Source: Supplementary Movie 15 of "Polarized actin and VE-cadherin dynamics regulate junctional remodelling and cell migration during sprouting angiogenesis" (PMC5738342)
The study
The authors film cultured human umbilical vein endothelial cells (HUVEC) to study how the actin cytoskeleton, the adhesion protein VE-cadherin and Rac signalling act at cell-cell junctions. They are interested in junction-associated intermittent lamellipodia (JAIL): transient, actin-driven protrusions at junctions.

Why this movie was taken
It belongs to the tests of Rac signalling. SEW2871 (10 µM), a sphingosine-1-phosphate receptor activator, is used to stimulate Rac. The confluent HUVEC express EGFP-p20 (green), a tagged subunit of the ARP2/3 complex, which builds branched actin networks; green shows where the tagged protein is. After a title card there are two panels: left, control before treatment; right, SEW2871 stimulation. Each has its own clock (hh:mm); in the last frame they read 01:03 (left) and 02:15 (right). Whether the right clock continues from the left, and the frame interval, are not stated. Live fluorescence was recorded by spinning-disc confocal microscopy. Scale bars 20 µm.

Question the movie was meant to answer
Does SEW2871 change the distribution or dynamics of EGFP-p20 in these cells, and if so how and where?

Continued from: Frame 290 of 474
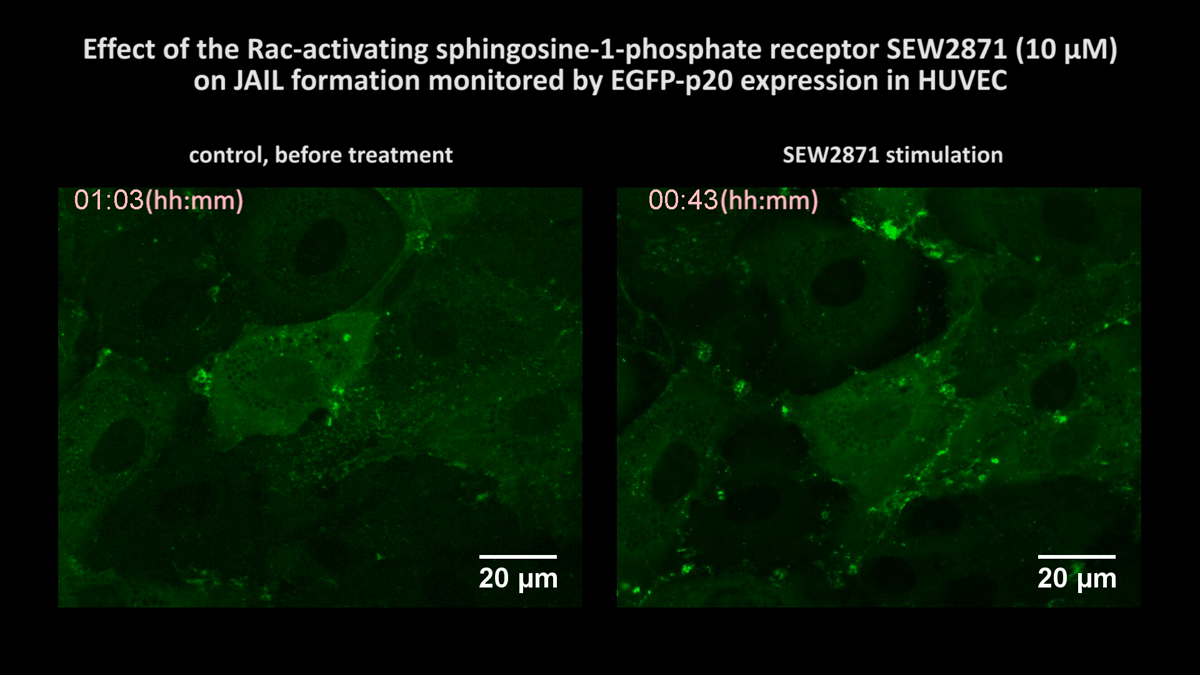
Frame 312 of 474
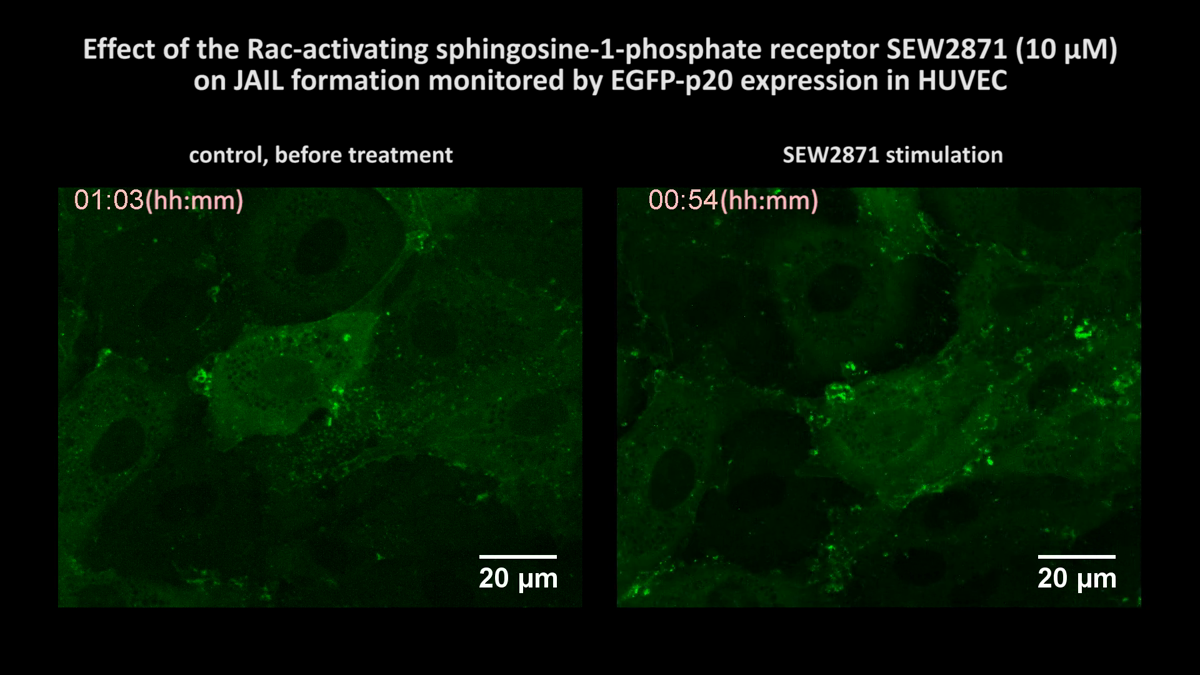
The SEW2871-treated endothelial cells keep relaying ARP2/3 activity from one contact to the next. The broken line on the central cell's lower-right border thickens by 00:45 into a band about 20 µm long, then fragments, leaving mainly small spots by 00:52. Right-hand neighbours form a band at 00:45 and new patches at 00:48–00:50. By 00:54 recruitment favours a ring-like cluster about 5 µm across at the central cell's upper-left border and another patch beyond the right neighbour's nucleus.

The corner cell's tip weakens after 00:43 and flares again at 00:52, so the same site can be reused within about 10 min. That probably reflects local exhaustion and reassembly of branched actin, with Rac still permissive, although repeated contact weakening would give the same pattern.

The dark crescent beside the upper neighbour stays open at about 150–170 µm², with the upper-right neighbour's edge sharply outlined along it and only a few EGFP-p20 spots inside. Stimulated recruitment elsewhere has therefore not closed this space, probably because the upper neighbour keeps drawing in, though a very thin lamella may still span it.

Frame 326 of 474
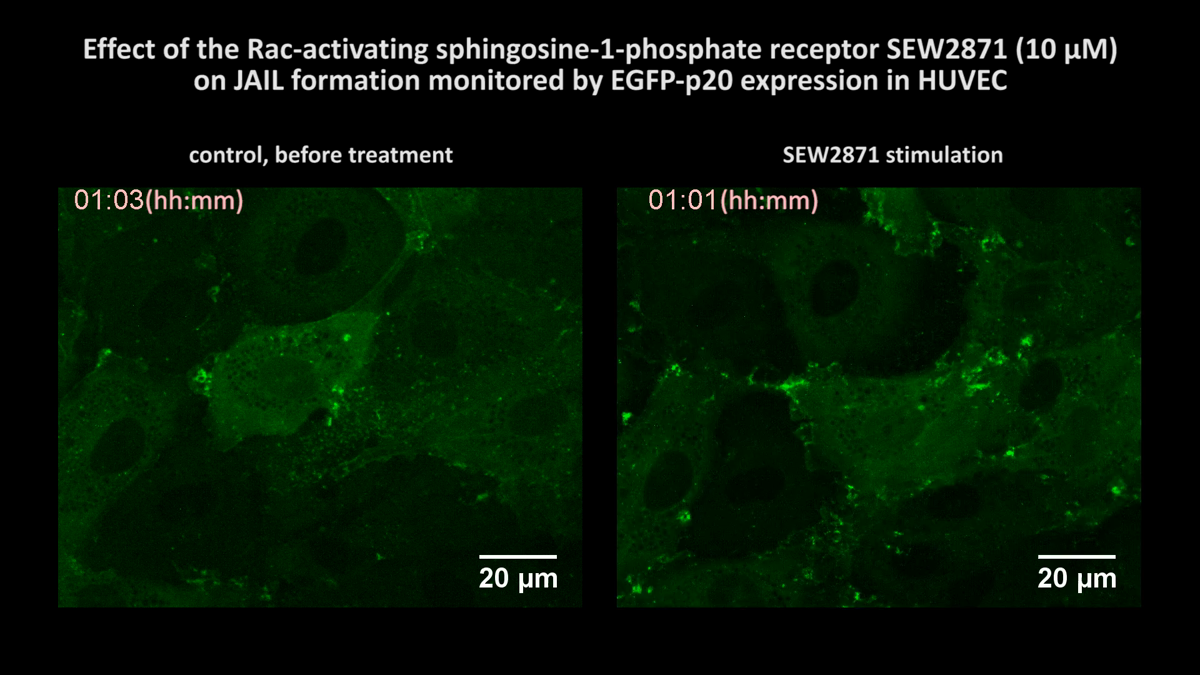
After an hour in SEW2871, the endothelial cells still restart ARP2/3 recruitment, often at contacts they have just used. At the corner where the central cell meets its upper and left neighbours, the EGFP-p20 ring opens into a broader arc at 00:55 and breaks up by 00:56. A lacy cluster rebuilds there by 01:00, and at 01:01 it has flattened into a streak along the border. Reuse can therefore take about 5 min, quicker than the 10 min I gave for the corner cell. Several cells meet here, so uneven tension may repeatedly loosen VE-cadherin contacts while Rac stays permissive.

The lower-right border flares at 00:55 and then keeps mostly spots. Activity grows instead beside the right neighbour's nucleus at 01:00–01:01, as the corner cell's tip brightens again above the dark crescent, which has widened to about 240 µm². The upper neighbour is therefore probably still retracting.

At 01:01 EGFP-p20 patches cover about twice the area they did in the control at 01:03, which supports a sustained increase, although drift with time or light exposure is not excluded.

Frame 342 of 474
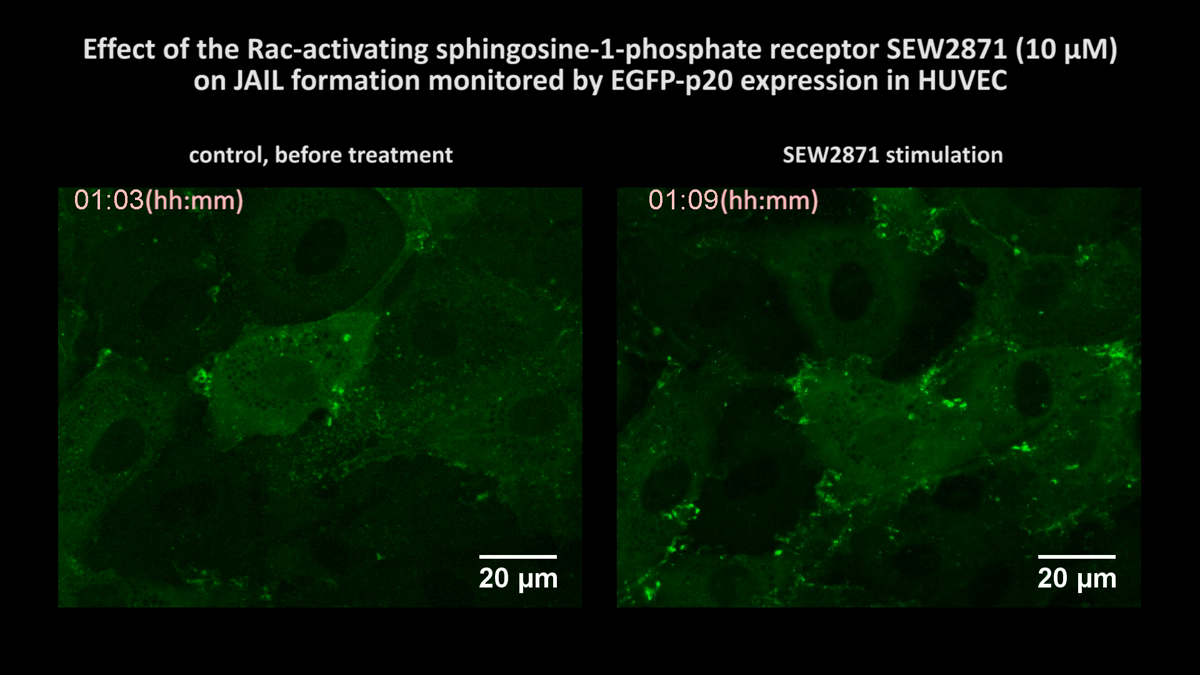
More than an hour into SEW2871, the endothelial cells still regenerate ARP2/3 sites at several contacts, with no sign of the response dying out. Where the central cell meets its upper and left neighbours, the EGFP-p20 streak gathers into a lacy cluster by 01:05. A dim, thin sheet also appears over the upper neighbour's darker territory, the clearest protrusion here and what a JAIL should look like. The cluster fades by 01:07, and ragged patches return by 01:09.

A lower-right neighbour turns a compact patch at 01:03 into an open outline roughly 10 µm across at 01:05, which soon breaks up. ARP2/3 at an advancing rim would explain this, although a large ruffle could too. The central cell's lower-right border flares at 01:05–01:06, and the right neighbour's far margin is brightest at 01:09.

The upper neighbour's nucleus shifts a few micrometres toward the right neighbour, but the cell stays separated from its right-hand neighbours by the dark crescent, still more than 200 µm². The edges facing that space grow scalloped and carry EGFP-p20, so these neighbours may be starting to advance into it. Rac activity itself remains unmeasured.

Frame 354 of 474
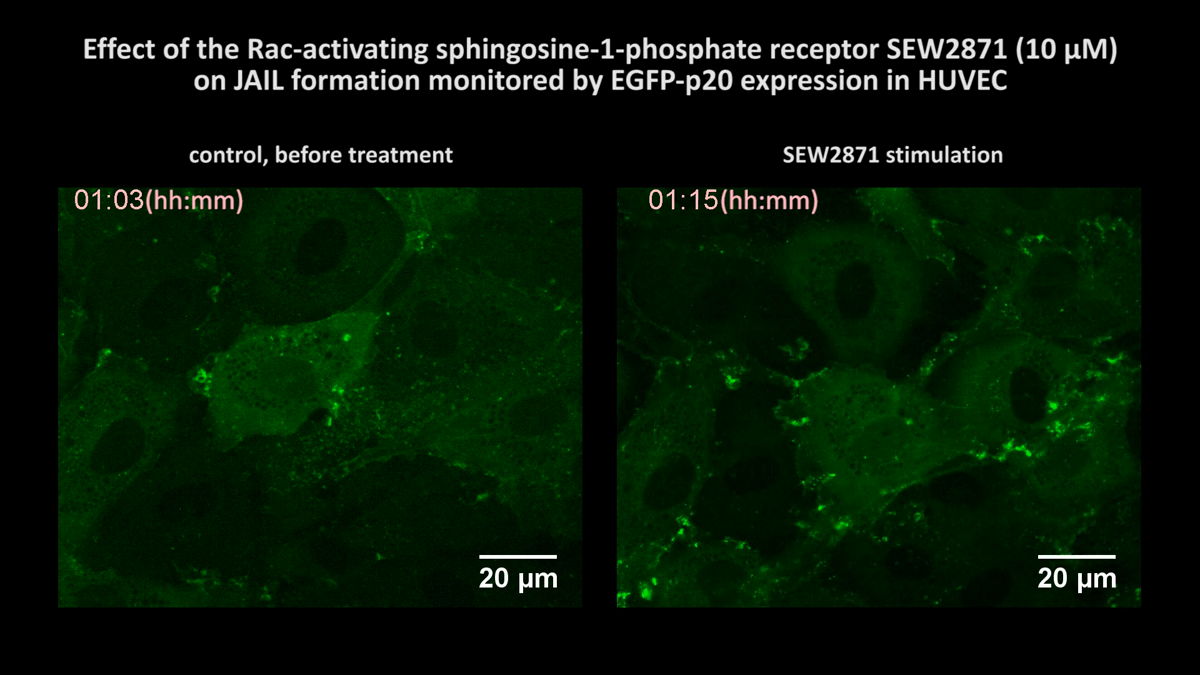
The SEW2871-treated endothelial cells keep handing ARP2/3 activity between contacts. Along the central cell's lower border, EGFP-p20 spreads from a loop at 01:09 into a broken band over 20 µm long at 01:10, then fragments into patches and spots. The corner cell's tip stays broad and lacy until 01:12, when a pointed process reaches over the dark crescent. Most of its bright recruitment is gone by 01:14, and the broad front has collapsed into a narrow, dim spike. Branched nucleation has probably stopped there while a remnant of the protrusion stays attached, though neither contacts nor overlap are labelled.

The upper neighbour's body grows more compact, and the crescent beside it stays open at 200–250 µm², edged with EGFP-p20 on the side of the right-hand cells.

The right neighbour's far margin quietens after 01:10. By 01:14–01:15 a broad cluster builds beside its nucleus and a band about 10 µm long forms on its lower border. The cluster could be a JAIL over an overlapping neighbour or a dorsal ruffle. Renewed bursts at 01:15 argue against complete desensitisation.

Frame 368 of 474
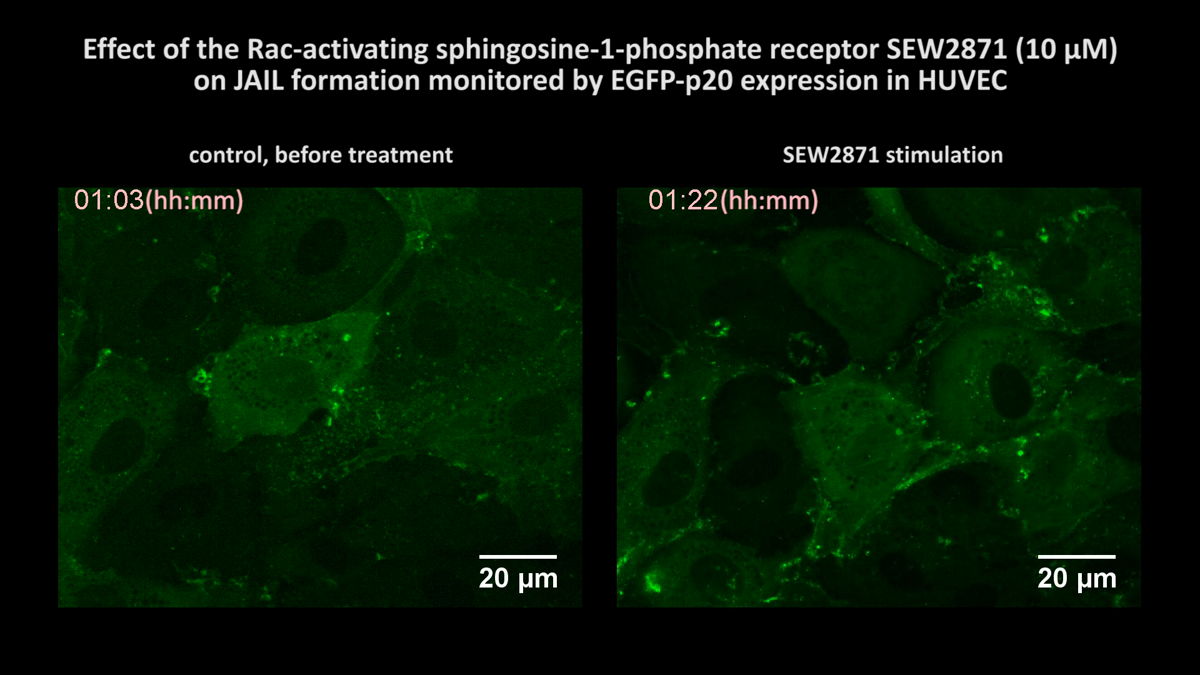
The right-hand neighbours spread ARP2/3-rich edges over the space beside the upper neighbour, which itself has probably entered mitosis. Their EGFP-p20-lined margin advances about 8 µm between 01:16 and 01:20, and the dark crescent shrinks from about 200 µm² at 01:15 to under 20 µm² by 01:21. ARP2/3-driven protrusion thus appears to reseal the sheet where a neighbour had drawn in.

The upper neighbour's nucleus, which excluded EGFP-p20 sharply through 01:17, becomes angular at 01:18, fades at 01:19 and is no longer visible by 01:20, in a cell now compact and smooth-edged. The right neighbour's nucleus stays crisp, so a field-wide focus shift is unlikely. Nuclear envelope breakdown would let the cytoplasmic tagged protein into that space; a nucleus lifting out of the optical section is the alternative, and division would decide.

The cluster beside the right neighbour's nucleus is mostly gone by 01:16, too brief to be a stable structure. The central cell's lower tip flares into a fan of patches at 01:16–01:17, then disperses. Recruitment then gathers above the right neighbour into a lacy cluster around small remaining dark spaces from 01:21, although thin, dim cytoplasm could look the same.

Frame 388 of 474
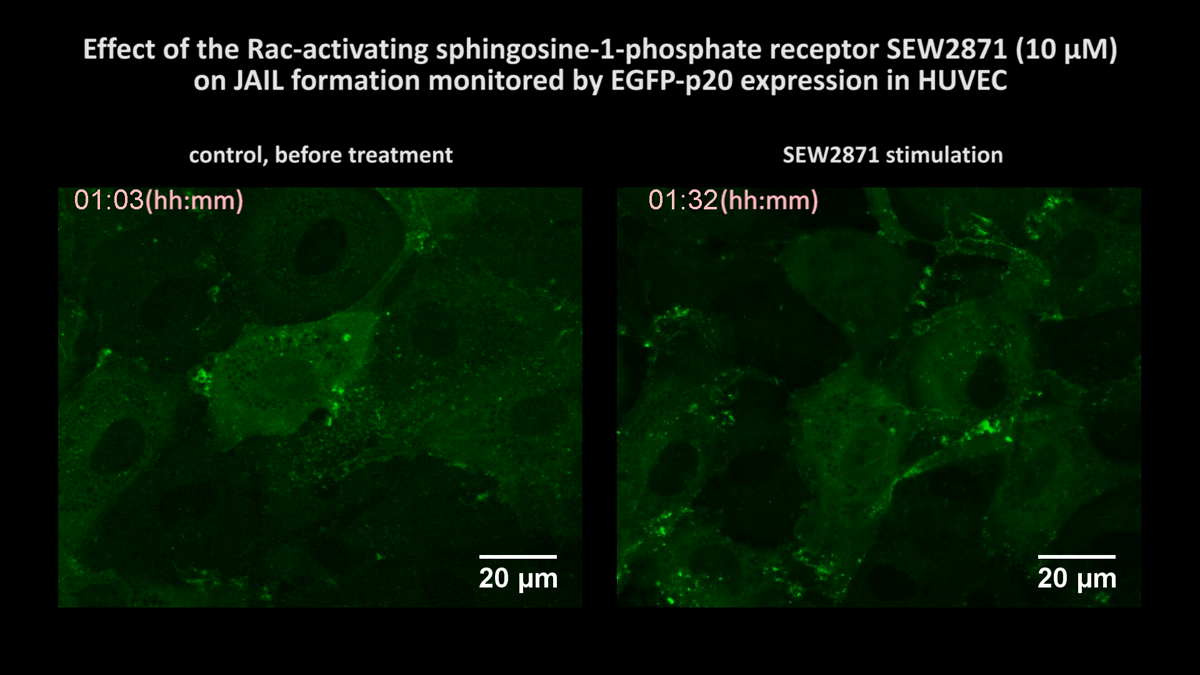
The endothelial cells now concentrate ARP2/3 around an opening dark space, as if several neighbours are trying to reseal one weakened contact. The space above the right neighbour grows from roughly 10 µm at 01:22 to about 20 µm by 01:30. EGFP-p20 follows its rim: a lacy cluster on the upper side at 01:27, rounded clusters between the upper and right neighbours at 01:30, then streaks along the upper strip at 01:32. The right neighbour's nucleus meanwhile shifts about 5 µm toward the central cell, so its movement may be stretching this contact. A very thin lamella would also look dark.

Not all recruitment is brief. The arc below the right neighbour persists throughout and gains a bright patch by 01:30–01:32, whereas a ring on the central cell's left edge at 01:27 is gone within minutes.

The upper neighbour shows no nuclear outline, but its edges have neither rounded clearly nor divided, so mitosis remains unconfirmed and nuclear displacement from the optical section stays possible.

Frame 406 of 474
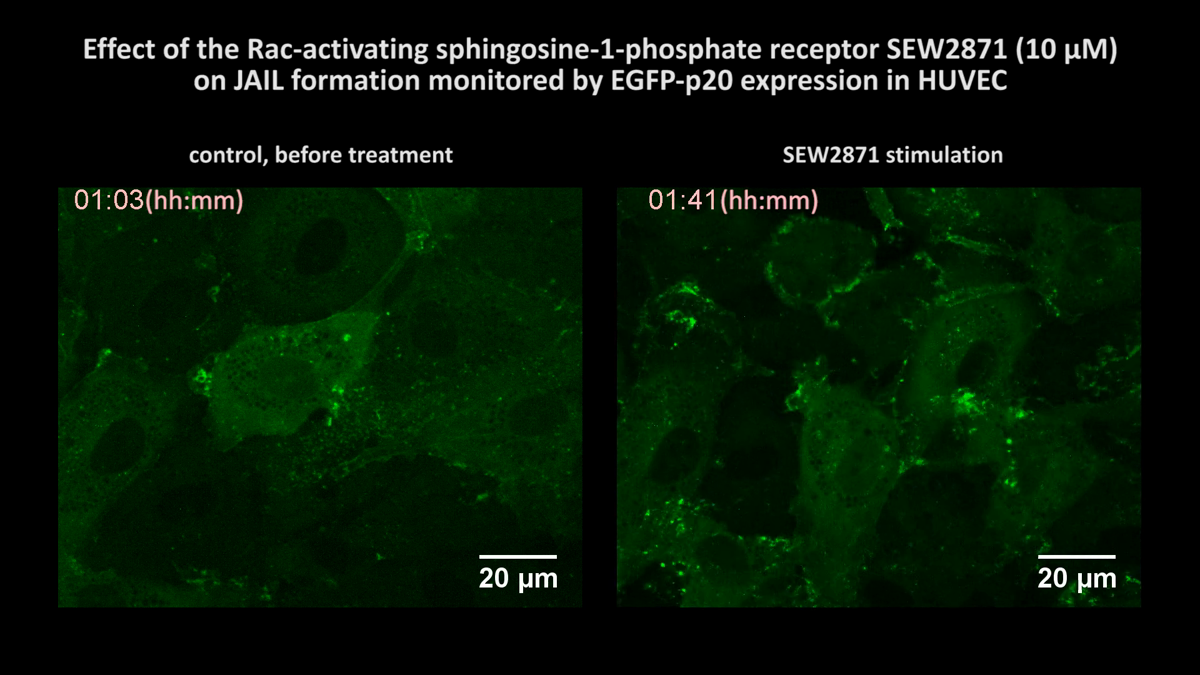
The upper neighbour has divided, which settles the earlier doubt: its nuclear outline was lost through mitosis. The cell keeps a smooth, largely patch-free body until 01:36, pinches near its middle by 01:38 and forms two lobes by 01:39, about 20 min after the nucleus faded. By 01:41 EGFP-p20 lines much of the upper daughter's margin, including the side facing its sister, and the sister's outer edge. ARP2/3 has probably been re-engaged to spread both daughters and bring their membranes together. In HeLa cells too, ARP2/3 is not enriched in the early furrow but gathers near it once it has contracted, although depleting it did not block division (PMC2527559). This burst is timed by the cell cycle and should not be counted as a SEW2871 effect. The lower daughter now occupies part of the dark space above the right neighbour, so the parent's retraction before mitosis probably helped open it.

Elsewhere cycling continues. The persistent arc below the right neighbour breaks up as a rounded lobe about 12 µm across, edged with EGFP-p20, appears there at 01:34–01:35, and the central cell's upper-left corner flares at 01:36 and again at 01:41.

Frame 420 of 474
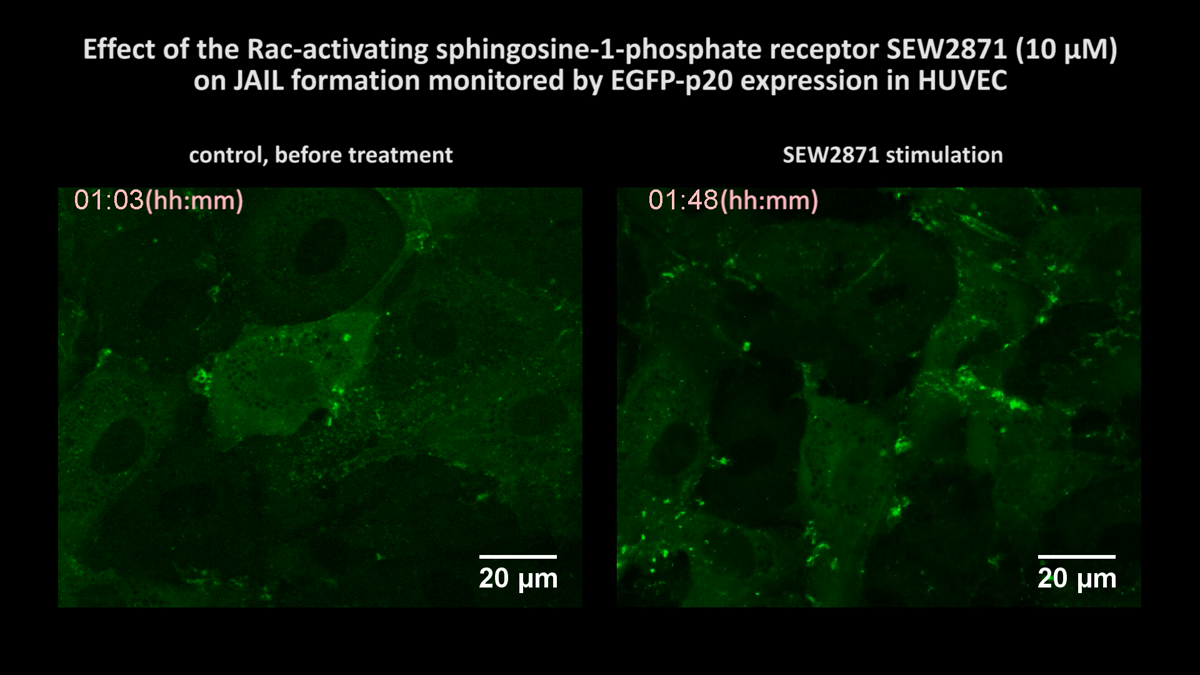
The two sister cells are flattening back into the monolayer and appear to be settling a new junction between them. At 01:41–01:42 EGFP-p20 rims the upper daughter. That rim then breaks up, and by 01:44 a straight line of signal about 15–20 µm long separates the sisters, staying through 01:48. As their outer edges quieten, both become broader and dimmer and cover much of the dark space beside them. ARP2/3 probably drove this spreading first and now persists where the sister membranes press together, although VE-cadherin is not shown and overlapping membrane could also brighten the line. A dark oval in the lower daughter by 01:48 fits a re-formed nucleus.

Elsewhere, the cluster below the right neighbour's nucleus grows into a ragged band over 20 µm long and lasts throughout, longer than a single typical burst here, so successive protrusions may overlap. The central cell's upper-left flare fades by 01:43, and compact patches then appear along its right margin at 01:45–01:48, so stimulated junctions still cycle locally.

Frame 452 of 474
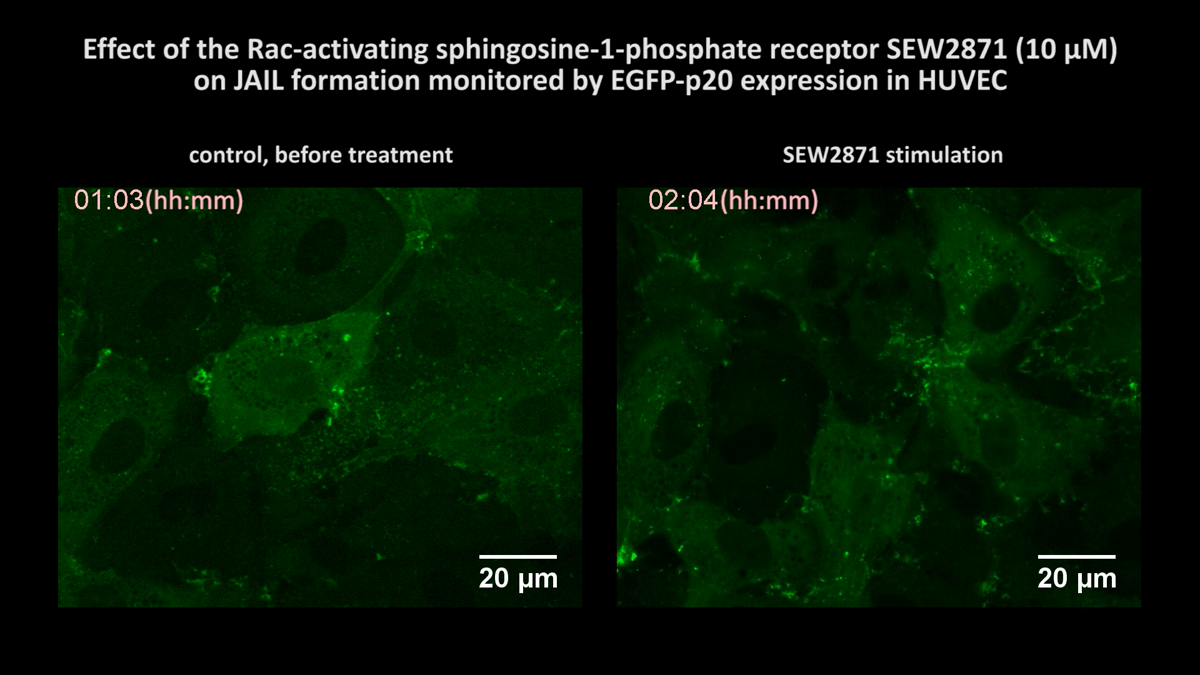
The right neighbour and the cell below it now keep their longest-lived ARP2/3 activity at a single shared contact while the rest of that border draws apart. The ragged EGFP-p20 band there breaks up by 01:50, gathers by 01:53–01:56 into a lacy cluster about 10–15 µm across, and frays into radiating specks by 02:01 and a fan of streaks over darker territory by 02:04. Both cells taper toward this focus as a dark wedge opens beside it. Tension on the shrinking contact probably keeps provoking overlapping protrusions, though the wedge could be a gap or a dim neighbour.

The sisters now have two dark nuclei flanking their former line, supporting completed division. That line thins after 01:53 and is essentially gone by 02:01, so ARP2/3 was probably needed to build the junction more than to hold it.

The central cell's right-margin patches vanish by 01:50, and smaller ones return after 02:01. A cell beyond the right neighbour keeps a zigzag, EGFP-p20-lined front throughout, which covers much of the dark space between them by 01:54 and faces the new wedge at 02:04. Stimulated cells thus still protrude after two hours, here along a persistent front.

